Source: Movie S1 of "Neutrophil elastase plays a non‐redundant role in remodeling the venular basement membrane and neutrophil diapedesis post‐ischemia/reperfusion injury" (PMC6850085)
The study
The authors ask what the protease neutrophil elastase (NE) does in ischemia/reperfusion injury, comparing wild-type mice with mice lacking NE in several organs.

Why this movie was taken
It is the wild-type example for the cremaster muscle model; Movie S2 is the NE-deficient counterpart. The muscle of an anesthetized mouse was exteriorized, its blood supply clamped for 30 min, then the clamp released and reperfusion followed for 120 min. The view is of a post-capillary venule and surrounding tissue by brightfield intravital microscopy: one greyscale panel, no fluorescent markers. The black dots belong to the optical Doppler velocimeter used to measure red blood cell velocity; they are not cells. A title printed over the opening frame reads "Ischemia reperfusion of the cremaster muscle (WT mouse)". One heading of the supplied caption says NE-deficient, but its text and the printed title say WT. Frame interval, scale and whether a pre-clamp baseline is included are not stated.

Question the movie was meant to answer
How do leukocytes in and around this venule behave over the filmed period in a wild-type mouse?

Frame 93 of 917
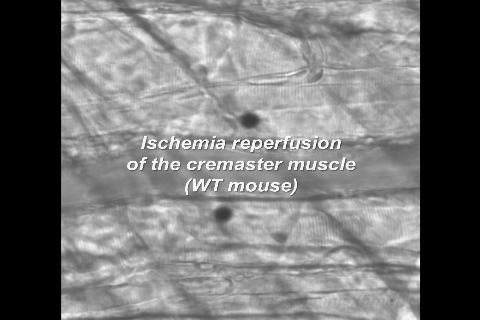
A post-capillary venule drains the cremaster here, running across the field as a broad vessel bounded by thin walls. Narrower vessels, probably capillaries, cross the muscle beside it, and the fine cross-striations are sarcomeres in the fibres it serves. In other studies of such venules, endothelium activated by reperfusion displays P-selectin, which lets leukocytes roll; chemokines and integrins then arrest them, and they crawl and squeeze through the endothelium, its basement membrane and the pericyte layer into the tissue. Neutrophils dominate the early response and carry elastase in their granules, a protease that could aid this passage or damage the wall. This wild-type animal shows recruitment with the enzyme present, for comparison with the knockout.

For now the venule looks largely uninflamed. Its lumen holds a smooth, streaky column of blood in which single cells are not resolved, which fits red cells blurred by flow, though one still cannot prove movement. No obvious row of round leukocytes lines the visible wall, and no crowd of them fills the nearby tissue, where the striations remain readable. The title hides much of the lumen, so a few rolling or adherent cells could be missed. Whether this is baseline, ischemia or early reperfusion cannot be told.

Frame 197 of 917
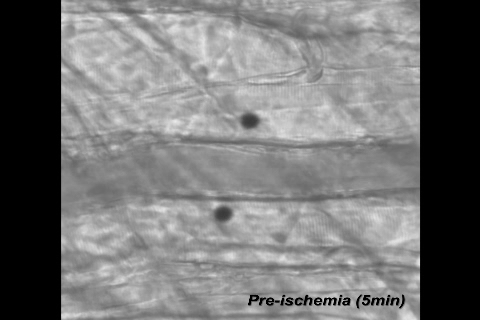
The venule is at its resting baseline, and at least one leukocyte is already rolling in it: the label now reads "Pre-ischemia (5min)", so the muscle has not yet been clamped. The lumen again shows a smooth, blurred column in which no single red cell stands out, as expected if blood is running fast. Against that blur a bright rounded body near the upper wall advances steadily along the vessel, about four cell diameters in 74 frames. A cell that stays resolvable while the blood smears past it is probably a leukocyte held back by brief bonds to the endothelium, and its heading gives the likely direction of flow. A fainter body near where it started holds its place and could be an adherent leukocyte.

None visibly gathers in the muscle outside, so this is sparse interaction, not inflammation. In other work, surgical preparation of the cremaster alone induces rolling, with few adherent cells before ischemia (PMC3043096); mobilised endothelial P-selectin is the usual explanation. The rolling here is therefore no sign of ischemic injury.

At the end, muscle detail softens across the whole field and a darker patch appears in the lumen near the lower wall. This may be a fade into the next clip, so I would not yet read it as slowing blood or tissue swelling.

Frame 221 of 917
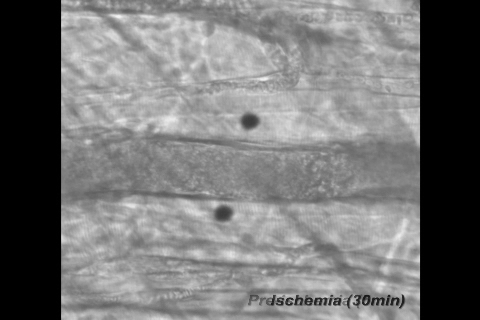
The venule has gone from fast flow to near-standstill: the clamp is now on, and the incoming label reads "Ischemia (30min)". The smooth, blurred column has given way to a coarse grain, most likely individual red cells and small aggregates that are sharp because they have stopped or nearly stopped. Much of that grain keeps its place over several frames, which supports stasis. The small branch vessels beside the venule now show packed cells too, and one below it holds a stack resembling a rouleau, so the whole local network appears affected. The gradual onset is a cross-fade between clips, so it says nothing about how quickly flow fell, and it explains the softening and dark patch noted earlier.

No leukocytes clearly line the wall, though packed red cells could hide them. Without flow, few new ones can arrive or roll. In other work, hypoxic endothelium meanwhile loses ATP and becomes primed for oxidant production at reperfusion.

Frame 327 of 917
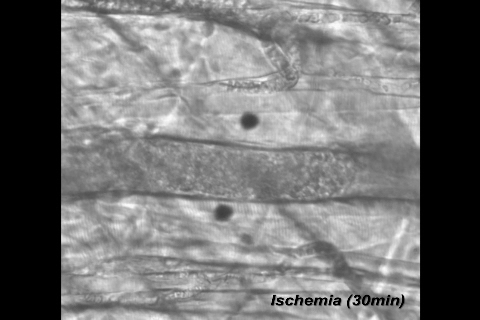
The venule is ischemic but not perfectly still: its packed, grainy column of red cells creeps slowly along the vessel. The grain keeps its pattern from moment to moment yet shifts by about one red-cell width over the interval, while walls and muscle stay put. The creep runs opposite to the leukocyte that rolled before clamping, so blood is probably seeping backward, perhaps because the clamp removed the upstream pressure and the venous side drains back; a slow shift of volume between branches is another possibility.

The fine vessels creep faster. In the one above the venule, a train of red cells advances toward the bend by several cell widths, and its tail pulls away to leave a stretch with few cells, probably plasma. Cells in the small branch below also slide along it. Some residual or collateral pressure therefore still moves blood, although far too slowly to blur the cells as before clamping.

The venule's width does not clearly change, and I see no row of leukocytes at its wall or cluster in the muscle. Their absence fits a nearly halted supply, since leukocytes must be delivered by flow before they can roll and arrest, although packed red cells could hide some. Any biochemical priming of the endothelium would be invisible here.

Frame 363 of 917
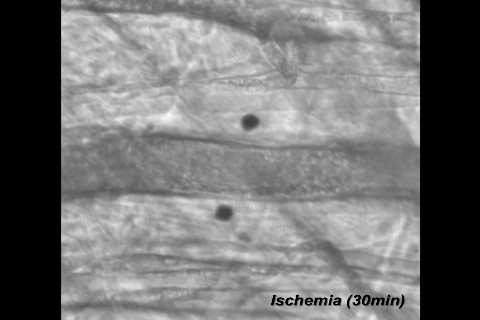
The venule remains in ischemic near-stasis, with no return of normal flow in this interval. Its red cells still form a packed, grainy column that goes on creeping in the same backward direction, by only a fraction of a red-cell width. The train of cells in the fine vessel above keeps edging toward the bend, faster than the venule's column, and the ladder-like stack in the branch below, probably a rouleau, which red cells tend to form when shear is very low, now barely slides. Perfusion is thus reduced to a trickle, not abolished.

At the end, grain, vessel walls and muscle striations all soften together. This is most likely the start of a fade to the next clip, not restored flow or edema; restarting blood would blur the lumen while leaving the striations sharp.

I see no leukocytes lining the wall and no cluster in the muscle, so nothing here shows that 30 minutes of ischemia recruits them. If recruitment follows, it probably needs reperfusion, which returns oxygen to the primed endothelium and delivers fresh neutrophils.

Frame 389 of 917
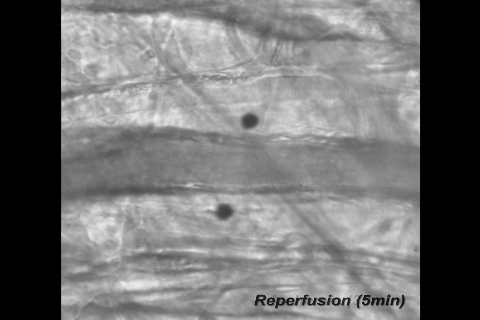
Blood is flowing through the venule again: the clamp has been released, and the label now reads "Reperfusion (5min)". The packed grain of stalled red cells has given way to the smooth, blurred column seen before clamping, and the oblique branch below has lost its dense, dark packing. The clips dissolve into each other, which confirms the suspected fade and means the speed of restart cannot be read here. A fine vessel above still looks beaded, so some capillaries may remain slow or plugged, though this is uncertain.

Returning oxygen and fresh leukocytes now reach the primed endothelium. In other work, oxidants and rapidly mobilised P-selectin start rolling within minutes. Here, bright slivers edge both walls, but they are thin and elongated, more like wall or perivascular tissue than round adherent cells. A few rounded outlines in the muscle above could be interstitial cells or leukocytes; because the focal plane also changed, I cannot call them newly emigrated.

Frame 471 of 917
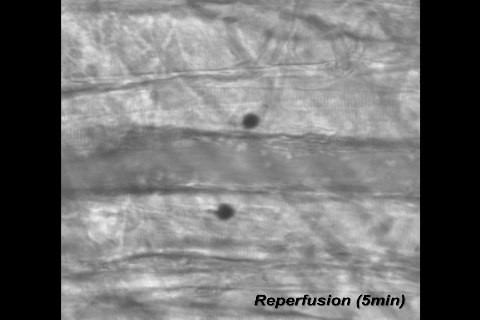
Early in reperfusion the venule carries fast blood without visibly holding or rolling leukocytes, while one fine vessel above it regains fast flow partway through. The venule's lumen stays smooth and finely streaked, and no discrete body stays put or glides along either wall until the end of the interval. In the fine vessel, resolved red cells at first file slowly along, in the same direction as the train seen in ischemia, so it was slow and not plugged. Midway the cells abruptly vanish into a smooth, streaked column, although the muscle beside them stays about as sharp and a change of focus had come a little earlier without hiding them. The likely cause is that flow there sped up until single cells blurred, a delayed recovery after the venule had already resumed; an edit in the clip cannot be excluded.

The rounded outlines in the muscle stay put, so they are more likely resident cells than migrating leukocytes.

At the end, small rounded bodies appear inside the venule near both walls, the first plausible leukocytes interacting with endothelium since the clamp. They arrive as the surrounding tissue blends into another view, so they probably belong to a later reperfusion clip despite the 5-minute label. Their apparent suddenness is therefore no measure of recruitment speed, and firm adhesion remains unproven until they hold position.

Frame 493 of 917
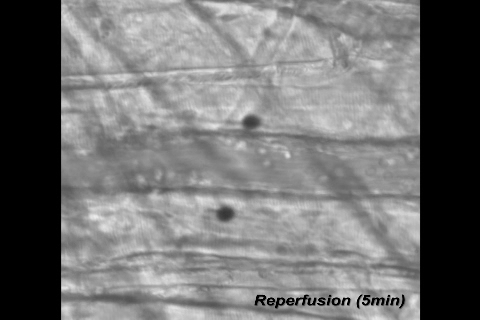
Leukocytes now appear to be arresting on the venule's endothelium. The rounded bodies near the lower wall, the bright cluster below the upper wall and several faint round outlines farther along the lumen keep their places while they sharpen. The blood around them remains smoothly blurred, so flow probably continues and the cells are resisting it. That strengthens the case for firm adhesion, which I left unproven, although this short interval cannot exclude very slow rolling or crawling. Outlines lying over the middle of the lumen probably sit on the near or far wall.

In other work, P-selectin slows such cells before chemokine-activated integrins, mainly LFA-1 and Mac-1 binding ICAM-1, hold them. Most are probably neutrophils, but brightfield cannot identify them.

The old and new views are still blending, so the cells' increasing clarity is not accumulation in real time, and the 5-minute label probably lags behind. A few rounded bodies in the muscle below cannot yet be called emigrated leukocytes.

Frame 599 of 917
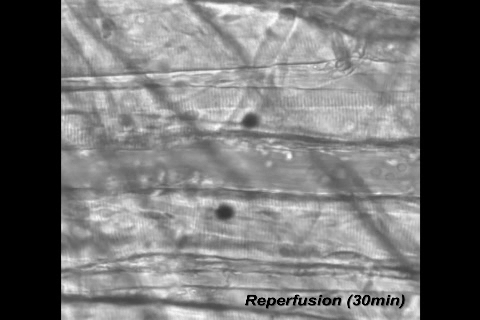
By 30 minutes of reperfusion, this wild-type venule holds firmly adherent leukocytes together with others that move slowly downstream. The new label shows that the 5-minute one had lagged, so these cells belong to the later time point. The row of bodies near the lower wall, the bright cluster below the upper wall and two round outlines farther along the lumen keep their places while the blood around them stays streaked, which favours integrin-mediated arrest. A third outline slides past those two by about one cell diameter, and bright cells near the upper wall advance by one to three diameters, one of them toward the cluster. All head the way the leukocyte rolled before ischemia, so they are probably rolling slowly with the flow, although crawling is possible. Some bright specks may be out-of-focus cells or small aggregates.

The firmly adherent set does not visibly grow, so recruitment happened mainly in the unfilmed gap. Outlines soften and return together with the striations, which is focus drift. In the fine vessels below, single cells appear and vanish, consistent with continuing capillary traffic. The dark rounded bodies in the muscle there stay put, and no cell is seen crossing the venule wall, so emigration is not shown.

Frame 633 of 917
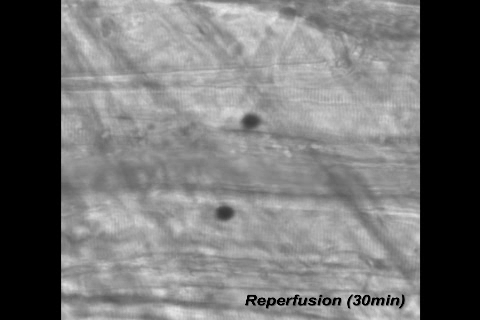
The wild-type venule at 30 minutes of reperfusion shows arrest and slow rolling side by side. The bodies near the lower wall and the brightest cell below the upper wall stay put against streaked, flowing blood, as integrin-held cells would. Meanwhile the leukocyte that had been edging along the upper wall speeds up, reaches the bright cluster and draws alongside its fixed cells, covering more than one cell diameter in under 30 frames. Another follows closely behind it. Joining held cells in this way is how a cluster could grow, though whether the newcomer arrests is not shown. Farther along the lumen, one round outline keeps its place while its neighbour goes on creeping downstream and fades; others dim with focus. In other work, P-selectin bonds permit rolling until integrins take over.

A dark cell comes and goes in the small looped vessel below, so microvascular traffic continues. I see no leukocyte crossing the wall.

At the end the oblique vessels above appear doubled, so another clip is probably blending in. The loss of cell and wall detail is therefore not evidence of detachment or edema.

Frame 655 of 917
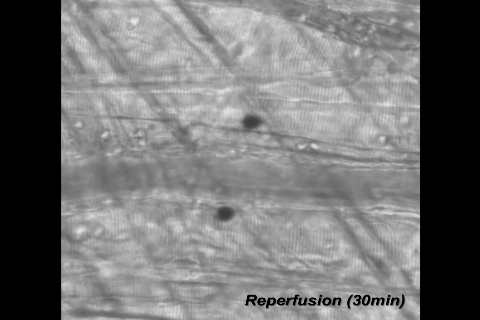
Leukocytes have probably begun to leave the venule and enter the muscle, the first plausible sign of emigration in this wild-type animal. Bright, rounded bodies now lie outside the lumen: several beside the upper wall, a close pair farther along it, and others in the muscle above and below. They emerge in place as one clip dissolves into the next, so no crossing of the wall is seen. The "30min" label probably lags behind a later reperfusion time.

The new focal plane shows the muscle striations more sharply, so some of these bodies could be resident cells newly in focus. The same change may hide adherent leukocytes over the lumen, so their fading is not detachment. The blood column remains smooth and blurred, consistent with continuing flow.

In other work, emigrating neutrophils pass the endothelium, then the pericytes and basement membrane. Elastase might assist them, but this clip alone cannot show its contribution.

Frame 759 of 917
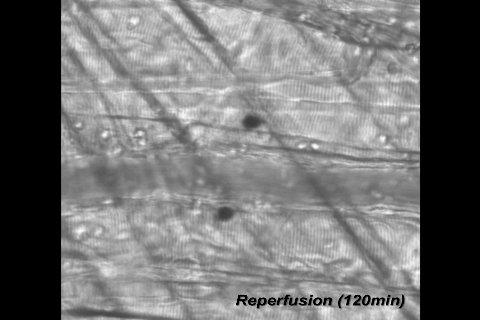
By 120 minutes of reperfusion, the label confirms, this wild-type muscle probably holds leukocytes that have already left the venule. Bright, rounded bodies in the tissue beside the upper wall, the close pair farther along it and those in the muscle below all persist once the clip is fully in view, so they were not blending artefacts. They keep their places, so neither crossing of the wall nor crawling through the muscle is seen; emigration, if that is their origin, happened mainly in the unfilmed gap. Some could be resident macrophages or mast cells, which brightfield cannot separate from neutrophils.

Inside the venule, which still carries smooth, blurred blood, leukocytes continue to interact with the wall. A pale outline near the lower wall holds its place, probably an adherent cell, while several pale bodies over the lumen inch downstream, each by less than one cell diameter here, as very slowly rolling or crawling cells would. Fewer cells stand out than at 30 minutes, and the earlier adherent cluster is not recognisable; emigration, detachment or the changed focus could explain that. Striations soften and recover with focus, giving no evidence of edema.

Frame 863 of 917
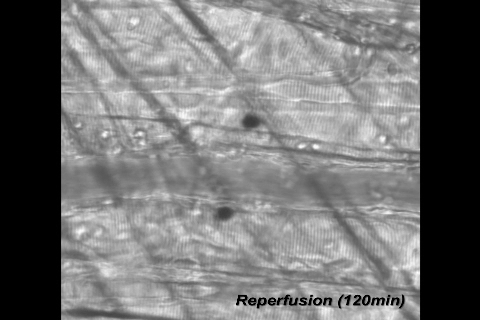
The wild-type venule late in reperfusion keeps several leukocytes moving slowly along its wall while the cells outside stay where they were. Against smoothly streaked blood, a pale body over the lumen advances about one cell diameter, and several others, upstream and downstream of it, creep the same way at similar pace. Their shared downstream heading favours slow rolling, with flow-aligned crawling as the alternative. A pale outline near the lower wall farther along does not move, which strengthens the case for a firmly adherent leukocyte. The venule thus still holds cells at different stages of capture. Their changing clarity follows focus, which softens and recovers late in the clip.

In the tissue, the rounded bodies beside the upper wall, the close pair farther along it and those in the muscle below keep their positions and spacing, so they are not crawling noticeably. The clip's real duration is unknown and may be too short to reveal slow interstitial migration, so their stillness cannot separate emigrated neutrophils from resident cells.

No cell is seen crossing the wall, and nothing here isolates elastase's contribution; that needs the comparison with the knockout.

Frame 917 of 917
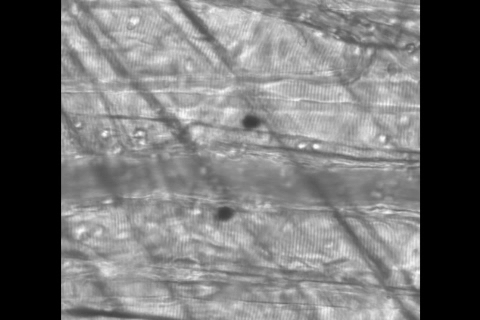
The wild-type venule ends the film at 120 minutes of reperfusion with blood flowing, a few leukocytes still interacting with its wall, and no visible change in the cells outside. The rounded bodies beside the upper wall, the close pair farther along it and those in the muscle below all keep their positions, and none is seen crossing the wall. The pale outline near the lower wall persists, and so does a faint patch over the mid-lumen, even as focus softens and recovers. Holding against flow, that patch is probably another adherent leukocyte on the near or far wall. Other pale bodies keep creeping downstream, by about half a cell diameter before the film stops.

Across the film, a rolling leukocyte is present before ischemia, clear multicellular adhesion appears by 30 minutes of reperfusion and probable extravascular leukocytes by 120, whereas ischemia alone showed no leukocyte gathering. This order fits reperfusion-driven recruitment on top of a low baseline; in other work, 30 minutes of ischemia and 120 of reperfusion likewise raised both adherent and transmigrated leukocytes in this muscle (PMC3043096). Arrival and emigration fell in unfilmed gaps here, and cell identity is unproven. Whether elastase aids wall passage must be judged against the knockout.

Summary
A post-capillary venule drains muscle and is the usual exit for leukocytes. In other work, reperfused endothelium slows them with selectins, arrests them through integrins and lets them cross the wall. At baseline ("Pre-ischemia 5min", to about frame 197), this wild-type venule carried fast, blurred blood and one clearly rolling leukocyte. Clamping ("Ischemia 30min", about 221–363) stalled red cells into a grainy column that crept slowly backward, while cells in a fine vessel above edged on toward its bend; no leukocytes visibly lined the wall. After release ("Reperfusion 5min", about 389–471), streaked flow returned, without visible adhesion. By 30 min (clip emerging about 471, label clear by 599, ending about 633), some leukocytes held still against flow while others moved slowly downstream, one joining a cluster at the wall. By 120 min (emerging about 655, label clear by 759, to 917), rounded bodies lay still in the muscle beside the venule, and inside it a few cells adhered while several crept downstream. Dissolves and lagging labels mean most recruitment fell in the gaps between clips.

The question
Largely answered for behaviour inside the vessel. One leukocyte rolls at baseline (109–183), none is evident in stasis (237–351) or early in reperfusion (397–455), several adhere firmly by 30 min beside slowly moving neighbours (499–623), and both kinds persist at 120 min (675–901). Movement slows from about 5 cell diameters per 100 frames at baseline to 1–3 at 30 min and about 1 at 120 min, if the clips play at the same rate, which is not stated. By 120 min probable leukocytes also occupy the tissue, mostly near the upper wall. The order fits adhesion followed by emigration after reperfusion, as measured elsewhere in this muscle (PMC3043096). However, no cell is seen crossing the wall, very slow rolling cannot be told from crawling, the focal plane differs between clips, and brightfield cannot separate neutrophils from other leukocytes or resident cells. This movie alone says nothing about elastase's contribution; the knockout movie also shows round cells along its venule at 30 and 120 min, so the contrast needs counts.

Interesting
During ischemia, blood in the venule crept opposite to the earlier rolling cell, while a fine vessel above kept advancing (237–351). Residual or collateral pressure and backward drainage from the venous side could explain it, making the ischemia slightly incomplete. The motion is certain; its cause is not. Velocimetry or fluorescent microspheres during clamping would test this.

A fine vessel near the venule carried slow, resolvable red cells early in reperfusion, then abruptly became smooth (397–441) without loss of muscle detail. Some capillaries may recover fast flow later than the venule, delaying oxygen return locally. Confidence is moderate, because an edit could contribute. Labelled plasma and red cells, imaged continuously through clamp release, would show it.

The close pair beside the upper wall lies between lines running parallel to the venule and stayed put (655–917), while cells inside the venule moved. Emigrated cells may be held in a perivascular sheath, behind basement membrane or pericytes; alternatively, they are resident cells or sit in a thin parallel vessel. Confidence is low to moderate. Confocal imaging with Ly6G, collagen IV, pericyte and macrophage markers would separate these, and comparison with the knockout would test whether elastase affects such retention.

